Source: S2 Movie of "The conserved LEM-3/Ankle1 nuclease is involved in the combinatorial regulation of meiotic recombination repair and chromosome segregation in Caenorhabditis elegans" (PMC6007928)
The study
The authors combine mutations in lem-3, which encodes a conserved DNA-cutting enzyme, with mutations in other nuclease genes and their scaffold. They ask what LEM-3 does in meiosis, using embryo viability counts, stained germlines and live imaging.

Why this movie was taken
It is one of a set filming the first and second meiotic divisions in wild type and mutants. This one is the lem-3 single mutant; the caption does not name the allele, but the paper says it mainly used mn155, a null. Embryos were filmed inside the uterus of live worms paralysed with levamisole and mounted on agar pads. Chromosomes are marked by mCherry fused to histone H2B, shown as a single greyscale panel in which bright means labelled chromatin. Spinning-disk confocal, one image every 10 s; 135 frames, so about 22 min if every time point is kept. No clock, labels or scale bar are visible in the first and last frames.

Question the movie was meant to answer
How do the chromosomes behave during the two meiotic divisions in an embryo lacking normal LEM-3?

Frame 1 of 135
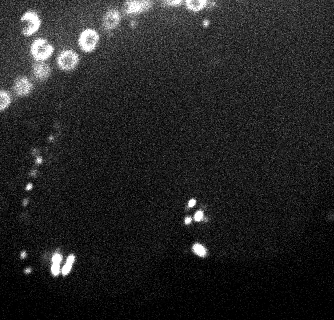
The movie looks into a living hermaphrodite whose germline feeds oocytes through the spermatheca into the uterus, with H2B::mCherry marking chromatin throughout. In *C. elegans*, fertilisation triggers completion of both meiotic divisions: an acentrosomal spindle near the cortex first separates homologues, held as six crossover-linked bivalents, then sister chromatids, and each division discards one set into a polar body. Recombination intermediates must be resolved first, or DNA may tether the separating sets. The experiment asks whether losing the nuclease LEM-3 alone leaves such links, which would appear as bridges or lagging chromatin.

One embryo is probably in metaphase I: its chromosomes form two compact, nearly parallel rows with a narrow gap, as expected when bivalents line up side by side with one homologue facing each pole. A single frame cannot exclude very early anaphase, and sets this close say nothing yet about bridges. A second group, several separate chromatin bodies beside a larger compact mass, is probably a neighbouring embryo, perhaps with meiosis II chromosomes beside a first polar body; one plane cannot settle this. Germline nuclei along the gonad show peripheral chromatin around a dark centre, probably the nucleolus, as is typical of pachytene. The string of small condensed points is probably sperm nuclei, though the two nearest the dividing chromosomes are harder to assign.

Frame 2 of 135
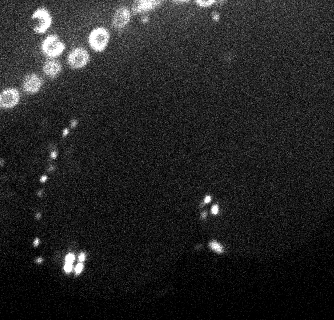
The homologues in the dividing embryo have not begun to part over these 10 s. The two sets remain as close as before; if anything the gap is slightly narrower. Each now resolves into two lobes, giving a two-by-two array. The whole field has shifted, germline included, so the worm moved and the optical plane probably changed. The lobes may therefore be individual chromosomes newly caught in focus.

The paired lobes fit homologue halves of bivalents still aligned at metaphase I, though very early anaphase remains possible. Only steady widening would decide between them. No bridge is visible, but the test for links left without LEM-3 comes when the sets pull apart.

In the neighbouring embryo, one of the three small chromatin bodies has dimmed, probably by leaving focus. The two points beside the dividing chromosomes now look continuous with the string of condensed nuclei, making sperm more likely.

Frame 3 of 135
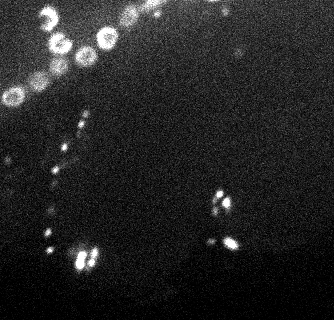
The chromosomes in the dividing embryo remain as two closely apposed sets, with the gap between them only slightly clearer than 10 s ago. That could be the start of separation, but it is no larger than the fluctuation across the first three frames, so late metaphase and early anaphase both still fit. The lobes of one set now merge into a bar while the other set keeps two, and faint haze alongside suggests more chromosomes above or below this plane. No DNA bridge is visible, but sets this close have yet to test whether losing LEM-3 leaves links.

The germline, sperm nuclei and embryos shifted by unequal amounts, so the tissues flexed, probably through residual body-wall or gonad-sheath contraction despite levamisole. In the neighbouring embryo, the dimmed chromatin body persists faintly, and a small spot beside the compact mass brightened, probably through refocusing. It could be polar-body chromatin, but its identity is unclear.

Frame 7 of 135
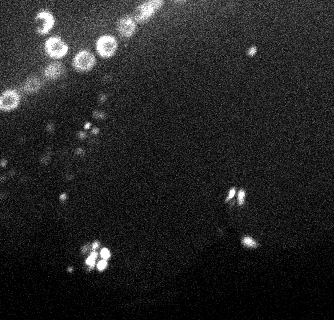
The dividing embryo still shows no anaphase progress over these 40 s. Its chromosomes have gone from two neat pairs to a cluster of roughly five or six lobes, as fainter ones sharpened beside the bright four. That looks more like refocusing or spindle tilt than separation. Six bivalents held in a ring-like metaphase I array is now an attractive reading, and it weakens the idea that each lobe is one homologue half, though overlap prevents a firm count.

In the neighbouring embryo, chromatin now forms two short, nearly parallel bars. Their spacing has not grown, so this could be metaphase II or very early anaphase II viewed from the side, or just a new plane. The nearby spot brightened and then almost vanished, fitting focus drift.

Both embryos slid relative to the germline, and the sperm string bunched up, probably through uterine movement, although sperm crawling could contribute. With no wide separation yet, the absence of bridges says little about LEM-3.

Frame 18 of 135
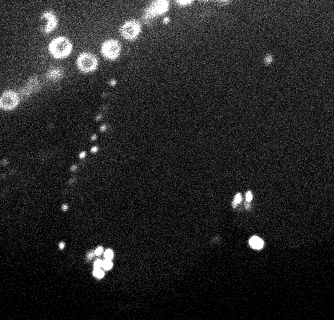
The left-hand embryo, next to the sperm, is probably still holding its homologues together in late prometaphase or metaphase I. About six lobes now resolve, one ringed by the others, matching the six bivalents of *C. elegans* oocytes seen roughly along the spindle axis. They shift and tilt as a group without parting over nearly two minutes, which argues against anaphase I.

The neighbouring embryo keeps two narrow sets, each now showing two lobes. Their spacing is at most slightly wider, so metaphase II or very early anaphase II remains the best guess. The compact mass beside them, possibly the first polar body, looks rounder and brighter, probably through refocusing.

One condensed spot beside the bivalents travels steadily toward the sperm string, by about a germline nucleus's width over the interval, while the bivalents drift slightly the other way. This favours a sperm crawling around the embryo, as *C. elegans* sperm are known to do in the uterus (PMC3561059), over passive tissue sliding. No bridge is visible, but without wide separation the *lem-3* embryos have not yet been tested.

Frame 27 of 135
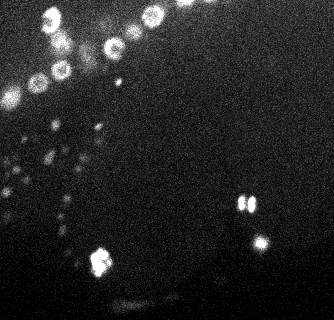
The left-hand embryo is still in late prometaphase or metaphase I, with its homologues together. Its six or so bivalents pack into a tighter cluster, but the group faded over about a minute and then returned in a clearly different plane, one that also shows other germline nuclei and more condensed sperm. Real tightening on the spindle is therefore possible, but focus or tilt could produce it too.

The neighbouring embryo's sets change from uneven, lobed pairs to two matched parallel bars, without moving apart; if anything they end slightly closer. After more than four minutes without separation, metaphase II, with sister chromatids on either side of the plate, now looks likelier than the early anaphase II I had left open. The first polar body, if that is what the compact mass is, blurs with the refocus.

Before the plane jumped, the sperm beside the bivalents kept moving toward the others while its neighbours barely shifted, supporting active crawling. Neither division has yet tested whether losing LEM-3 leaves bridges.

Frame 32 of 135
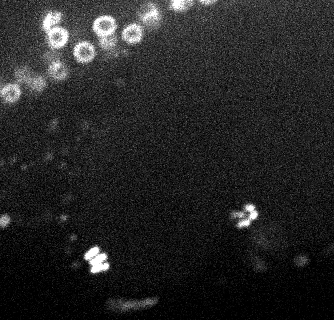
The left-hand embryo now looks most like metaphase I. Its packed cluster resolves over about 20 s into three parallel rods, which then keep their order while tilting slightly. They are probably bivalents side by side, each lying along the spindle axis with its homologues toward opposite poles, and the rest of the six out of plane. The apparent tightening I noted last time therefore cannot be taken as real compaction.

In the neighbouring embryo, the two bars give way within 10 s to a cluster of four or five chromatin lobes, later a partly open ring. Such a quick change, as other germline nuclei come into view, points to refocusing or spindle tilt rather than anaphase. The bars may have been neighbouring chromosomes rather than opposed sister sets, although metaphase II still fits. The putative polar body and most sperm fade together as the plane drifts. With no sets pulling apart, bridges in *lem-3* remain untested.

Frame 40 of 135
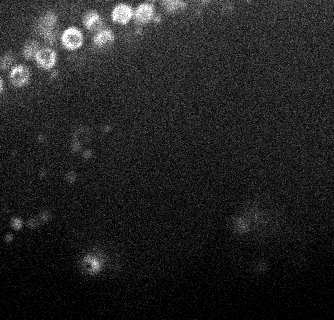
The left-hand embryo probably remains in metaphase I. Its three rods give way to a rosette of about six lobes, one ringed by the others, which holds for roughly 30 s without parting before blurring in the last frame. This again matches six bivalents viewed nearly along the spindle axis. The rearrangement begins while the germline nuclei are almost unchanged, so the spindle may be tilting; in other *C. elegans* work, the meiotic spindle rotates relative to the cortex before anaphase. Later, however, different germline nuclei come into view, so much of the change could be depth. My reading of the rods as bivalents lying along an in-plane spindle axis is therefore less secure.

The neighbouring embryo's chromosome ring shrinks to a few lobes, then haze. Because both embryos fade together as the germline view changes, the chromatin is leaving focus rather than decondensing. Neither set has visibly separated, so this interval still cannot show whether losing LEM-3 leaves bridges.

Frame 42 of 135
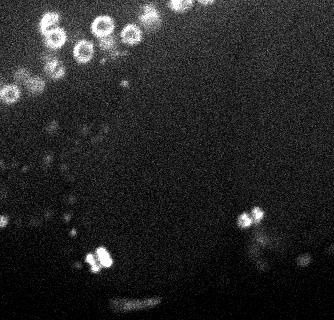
The left-hand embryo's chromosomes return to view still condensed and close together, so their fading was loss of focus, as I inferred. They reappear as four touching lobes, then within 10 s resolve into a solid bar facing two smaller lobes across a clearer narrow gap. The sets are no farther apart than in the opening views, which this closely resembles, so metaphase I in a different plane remains the best reading. Homologue separation may be starting, but only continued widening would show it. No bridge is visible, and loss of LEM-3 remains untested at this narrow gap.

In the neighbouring embryo, haze gives way to a bright, uneven cluster and then two similar lobes, with fainter chromatin beside them. These could be the meiosis II chromosomes or a first polar body; the large plane change breaks continuity with my earlier labels. Germline nuclei change at the same time, so neither rearrangement is evidence of segregation. The elongated chromatin body beside the left-hand embryo also comes back in the place it held before the blur, so it is a fixed structure at that depth, probably a flattened somatic nucleus.

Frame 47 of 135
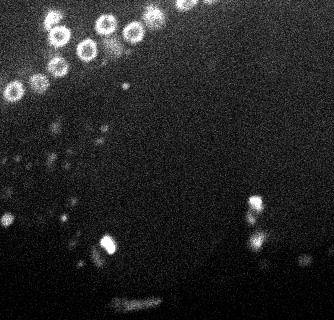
The left-hand embryo is beginning to separate its homologues, probably as early anaphase I. Its chromosomes first align as two clean parallel bars, then the gap widens steadily, the centre-to-centre spacing growing by about half over 50 s while the germline nuclei hold nearly the same focus. That is far more than the earlier fluctuations, although one set dims strongly beside its bright partner. The spindle is therefore probably also tilting or moving in depth, which could account for part of the apparent separation. No chromatin bridge spans the gap, an encouraging first sign for the *lem-3* mutant, but the sets are still close and a thin or out-of-plane link would be missed.

The neighbouring embryo is probably entering anaphase II at almost the same time. Its two sets swing abruptly from side by side to stacked within 10 s and their spacing also grows by roughly half, with the germline view steady. One set dims as it swings, so rotation in depth may exaggerate or hide some of the widening. The haze beyond them sharpens in place into a third compact body; it was not pulled from either set, so it is probably the first polar body coming into focus.

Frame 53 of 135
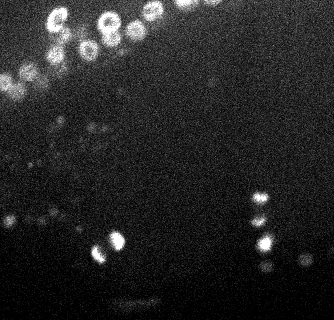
The left-hand embryo is now convincingly in anaphase I. Its homologue sets move apart step by step over a minute, their centre-to-centre distance growing by about a third to roughly a germline nucleus's width. Most of this widening precedes the final focus change, so tilt alone is unlikely. In other *C. elegans* work, separase cuts the cohesin beyond the crossovers, then microtubules between the chromosomes push the sets apart (pushing: PMC5684144).

The neighbouring embryo's two sets also separate by about a third, slowly at first, then faster after about 30 s, which supports the reading that sister chromatids are parting in anaphase II. The compact body, which lies in line beyond the lower set and is not part of the widening pair, is probably the first polar body.

Both gaps end dark, with no chromatin bridge or laggard visible. This is the first real test in this movie, and *lem-3* loss alone leaves no obvious link, although thin or out-of-plane DNA could be missed.

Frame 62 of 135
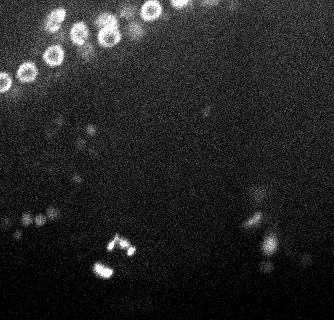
The left-hand embryo is now in mid-to-late anaphase I. Its homologue sets keep moving apart, their centre-to-centre distance growing by roughly a third over about 90 s, while the axis between them swings by some 20 degrees. The set nearer the germline resolves in the last 20 s from a solid bar into an arc of three or four bodies, probably individual chromosomes spreading or tilting into view. Its partner stays compact and may be destined for the first polar body, although no extrusion is visible. The arc's touching lobes lie within one set and are not a bridge between homologues.

The neighbouring embryo's sister sets separate only a little further. The set beside the putative first polar body should become the second polar body, with the farther set retained as maternal chromosomes. That farther set broadens and turns hazy while its sister stays sharp; depth drift or the first loosening of its chromatin would look alike here, so pronuclear decondensation cannot be claimed.

The left-hand gap stays dark. The right-hand gap is dark in most frames but carries a faint haze for one frame, about 20 s before the end, when the broadening set and a lobe of its sister face each other. It is gone 10 s later, so overlapping blur is likelier than a bridge, though a very brief thin link cannot be excluded. No lasting chromatin link is visible without LEM-3.

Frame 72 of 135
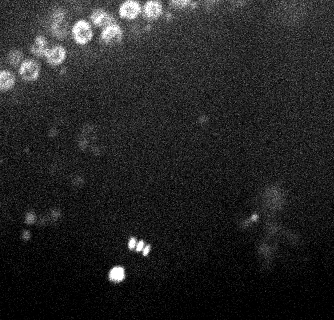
The left-hand embryo has probably finished anaphase I and is setting up meiosis II. The set farther from the germline contracts from a bar into a smooth, bright ball, supporting my guess that it is the first polar body, although no membrane is visible to show extrusion. The retained set stays condensed and rearranges: its arc becomes a cluster, briefly resolves into five or six short bodies in two rows, and ends as three parallel rods side by side. These are probably chromosomes, each with its two sisters still joined, being aligned by a new spindle, with the others out of plane. Tilt and refocusing contribute, so metaphase II is likely rather than certain. The sets have stopped separating.

The gap stays dark, so *lem-3* loss leaves no visible link after the first division.

The neighbouring embryo's chromatin fades, partly before the germline refocuses. The broader haze at its far set could be early pronuclear decondensation, but depth drift explains it equally well.

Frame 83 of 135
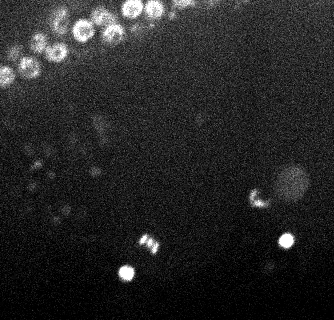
The right-hand embryo has probably completed meiosis II, and its retained chromosomes are becoming the maternal pronucleus. The haze I could not interpret now resolves into a smooth-edged, dim, even disc that grows from about one to about one and a half germline nucleus widths, as expected when chromatin decondenses and fills an expanding nuclear envelope. Refocusing helped reveal it, but the disc keeps enlarging after the neighbouring bodies sharpen, so early pronuclear decondensation now outweighs depth drift. The crescent beside it is probably second polar body chromatin; it is lobed and brighter than the disc, so it looks still condensed. The bright ball beyond is the first polar body returning to focus. This comes about five minutes after anaphase II became clear. No chromatin strand visibly joins crescent to pronucleus, so *lem-3* loss appears compatible with a completed second division here.

The left-hand embryo remains in probable metaphase II. Its rods tilt and partly overlap but do not split into separating sets, and their distance from the first polar body barely changes.

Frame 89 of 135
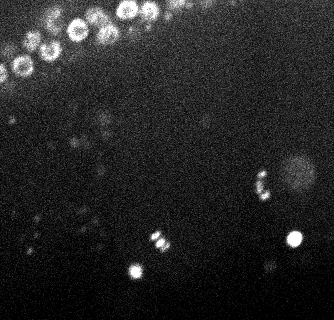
The left-hand embryo is still holding its sister chromatids together in probable metaphase II. Three short rods remain side by side for the full minute, their long axes pointing roughly toward the first polar body, as expected if each chromosome lies along a spindle whose pole faces that side. The rods tilt slightly and one stays dimmer, but none splits, and their distance from the polar body barely changes. Anaphase II has therefore not tested this embryo for bridges.

In the right-hand embryo, the maternal pronucleus keeps its size, so the earlier expansion has paused or slowed. The putative second polar body chromatin opens from a compact hook into a longer arc of three or four lobes. These look like condensed chromosomes; spreading, rotation or a depth change could each open the arc. The contrast suggests that the two sister sets have different chromatin fates, probably in separate compartments. The gap between them stays dark, so no link is visible without LEM-3.

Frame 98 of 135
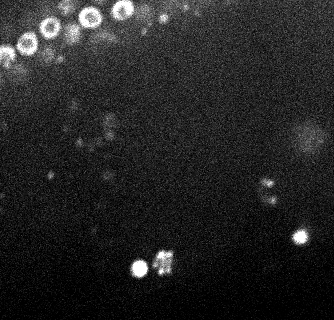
The left-hand embryo is probably moving its meiosis II chromosomes toward the cortex, rearranging them as it goes. The centre of the chromosome group closes about a third of its distance to the first polar body, much of that while the germline focus is still steady. The three rods resolve into a rosette of six or seven lobes, then a compact cluster with upright rows beside the polar body. In other *C. elegans* work, the spindle shortens and rotates at the cortex before anaphase, which fits. Sister chromatids may be starting to part, but tilt and the late plane change could also produce these rows, so anaphase II and a bridge test must wait for steady widening.

In the right-hand embryo, the maternal pronucleus moves steadily away from both polar bodies, nearly doubling its distance from the second. This is probably early inward migration, driven by microtubule motors or cytoplasmic flow. The second polar body's arc stays condensed but fades with focus. No chromatin strand trails the pronucleus, further evidence that *lem-3* loss left no visible link here.

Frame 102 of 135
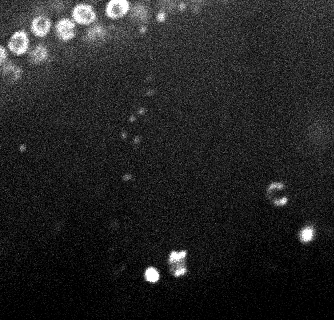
The left-hand embryo may be entering anaphase II, but the split is not yet established. Its chromosome cluster resolves over the last 20 s into two condensed groups with a dim centre, yet its overall length barely changes. Chromatin has been redistributed in the image rather than clearly pulled apart, and a tilted ring of metaphase II chromosomes could produce the same pattern. Faint chromatin still fills the middle. Before clear separation this is probably out-of-focus chromosomes, so I would not call it a bridge; if it persisted as the groups moved apart, it would matter for *lem-3*. The cluster also gets no closer to the first polar body, so the approach I described has stopped.

In the right-hand embryo, the second polar body's chromosomes sharpen into an open ring while the pronucleus fades at nearly the same distance, mostly a focus change. Between the gonad and the left-hand embryo, one sperm nucleus travels over a nuclear diameter in 30 s, faster than its neighbours, again suggesting crawling.

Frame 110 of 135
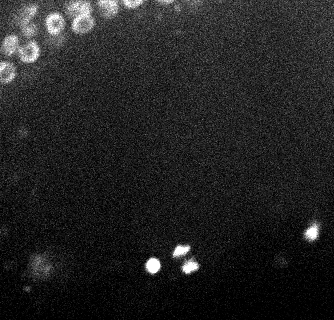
The left-hand embryo is probably in early anaphase II, with its sister chromatids starting to part. The two groups I could not interpret resolve into compact, nearly parallel bars. The plane jumps early, but over the next 50 s, with the germline nuclei holding focus, the bars move apart by about a quarter. Meanwhile their axis swings by about 20 degrees, carrying one set away from the first polar body, so the spindle is probably still pivoting as it separates them.

The chromatin between the groups thins but does not yet clear, weakening any reading of it as a bridge without excluding one. One set still shows a faint spur pointing toward its partner, perhaps a slightly lagging chromosome or one out of focus. The sets are still close enough for their blur to fill the gap, so this remains an incomplete test of *lem-3* loss.

In the right-hand embryo, the second polar body's chromosomes fade in place over about 40 s, most simply by leaving focus. A dim round nucleus appearing beyond the left-hand embryo's polar body cannot be assigned.

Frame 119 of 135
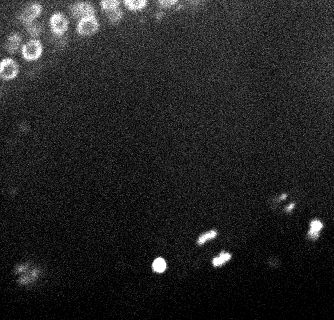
The left-hand embryo is now clearly in anaphase II, pulling sister chromatids apart. Over about 90 s the two sets widen their spacing by nearly half, fastest in the first 50 s. Their axis stays almost fixed, so the pivot has largely stopped and tilt explains little of this. Both sets remain condensed, matched bars, as expected if microtubules between them drive them apart.

The faint spur I noted is absorbed into its set as the gap falls to background within about 50 s, so it was probably a slightly lagging or out-of-focus chromosome. This is a proper meiosis II test, and *lem-3* loss leaves no visible bridge.

Both sets also move away from the first polar body by about a germline nucleus's width, perhaps carried by cytoplasmic flow along the cortex. The set farther from the germline probably becomes the second polar body.

In the right-hand embryo, condensed bodies reappear, probably the second polar body's chromosomes, supporting my view that they had only left focus. Its first polar body, a single compact mass until now, resolves into two touching bodies. Its chromatin may have split into two clumps, or two clumps stacked in depth may have rotated into view; a small focus change at that moment prevents choosing.

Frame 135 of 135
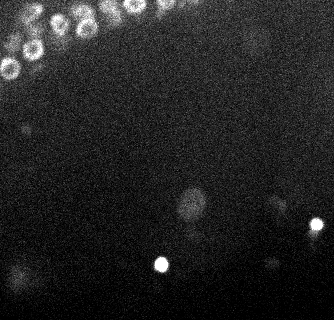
The left-hand embryo has finished anaphase II, and the sister set nearer the germline is becoming the maternal pronucleus. Within about 30 s its compact bar softens and dims, then swells into a smooth oval, on average about a third wider than a germline nucleus and still enlarging as the movie ends. Germline focus is similar at start and end, so decondensation inside a growing nuclear envelope explains this better than defocus. The other set stays condensed and lobed longer, as expected for a second polar body, then fades, probably by leaving focus. It also shifts back toward the compact first polar body, turning the axis between the sister sets by about 20 degrees.

The gap widens further and no strand crosses it. Both embryos thus appear to complete meiosis II without visible bridges, suggesting *lem-3* loss alone is tolerated, perhaps because other nucleases compensate; thin or out-of-plane links remain possible.

The nucleus I could not assign beyond the first polar body briefly resolves into about five condensed lobes, so it is probably the next oocyte or embryo with its bivalents.

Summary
*C. elegans* oocytes separate homologues, then sister chromatids, discarding one set each time into a polar body; only the retained chromosomes become a pronucleus. Two *lem-3* embryos showed staggered parts of this sequence (times assume 10 s per frame).

The left-hand embryo kept its condensed bivalents together, probably in metaphase I, until about 7 min. Homologues then parted over roughly 7–10 min. By 12 min one set was a compact ball, probably the first polar body, while the retained chromosomes probably rearranged for metaphase II. Sisters began separating at about 17–18 min and were clearly apart by 19.7 min. By 22.3 min the inner set had swollen into a smooth pronucleus, still growing.

The right-hand embryo, already in probable metaphase II, separated sisters from about 7 min. Its maternal pronucleus was a distinct disc by about 12.5 min, reached its plateau size of about one and a half germline nucleus widths by 14 min, and had moved away from the polar bodies by 16 min. Much apparent rearrangement reflected focus changes.

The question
Mostly answered. Without normal LEM-3, chromosomes still separated into two sets, with no persistent chromatin bridge visible in one meiosis I and two meiosis II divisions. Frames 47–62 show anaphase I in the left-hand embryo and anaphase II in the right-hand one; frames 110–119 show the left-hand embryo's anaphase II. In the left-hand embryo H2B signal between the sets fell to background in both divisions. A faint spur at frame 110 was gone by 119, and a haze in the right-hand gap lasted one frame (60). Pronuclei in frames 76–89 and 129–135 support completion.

The wild-type companion movie runs the same sequence, with about 12 min between the two anaphase onsets against about 10 here, one embryo each. In the companion *lem-3; slx-4* movie, H2B-positive links clearly join the sets, so this imaging can reveal coarse bridges. The *slx-4* single shows a link in early anaphase I that then clears. So LEM-3 alone appears dispensable for visible separation, and the double mutant suggests it backs up SLX-4-dependent nucleases. Consistent with this, *slx-4* singles give about 20% viable embryos and *lem-3; slx-4* doubles none (PMC5820297). Few embryos, single planes and possible ultrafine DNA limit this.

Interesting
First, sister sets met different fates: one decondensed into a pronucleus while its partner stayed lobed longer (frames 76–89 and after 119). Cytoplasmic volume or nuclear-envelope assembly may differ. I am fairly confident of the contrast, less so of polar-body identity. Imaging envelope, membrane and H2B markers through full z-stacks would test it.

Second, the left-hand embryo's chromosome axis swung about 20 degrees as anaphase II began (frames 102–110), held nearly steady to 119, then turned back by a similar angle by about 127. The wild-type movie also shows a swing as its sister sets part, so this probably does not depend on losing LEM-3. Spindle rotation may overlap the onset of separation. Confidence is moderate to low because depth changed; tubulin and cortex markers in three dimensions, with dynein depletion, would help.

Third, individual sperm nuclei outpaced their neighbours near the left-hand embryo: one toward the gonad (frames 7–27), another away from it by over a germline nucleus's width in 30 s (frames 98–101). Opposite directions argue against simple tissue sliding and fit crawling around embryos, as known in the uterus (PMC3561059), but show no common destination. I am moderately confident of active movement. Tracking labelled sperm relative to uterine landmarks, with motility-defective sperm as a control, would separate crawling from tissue flow.

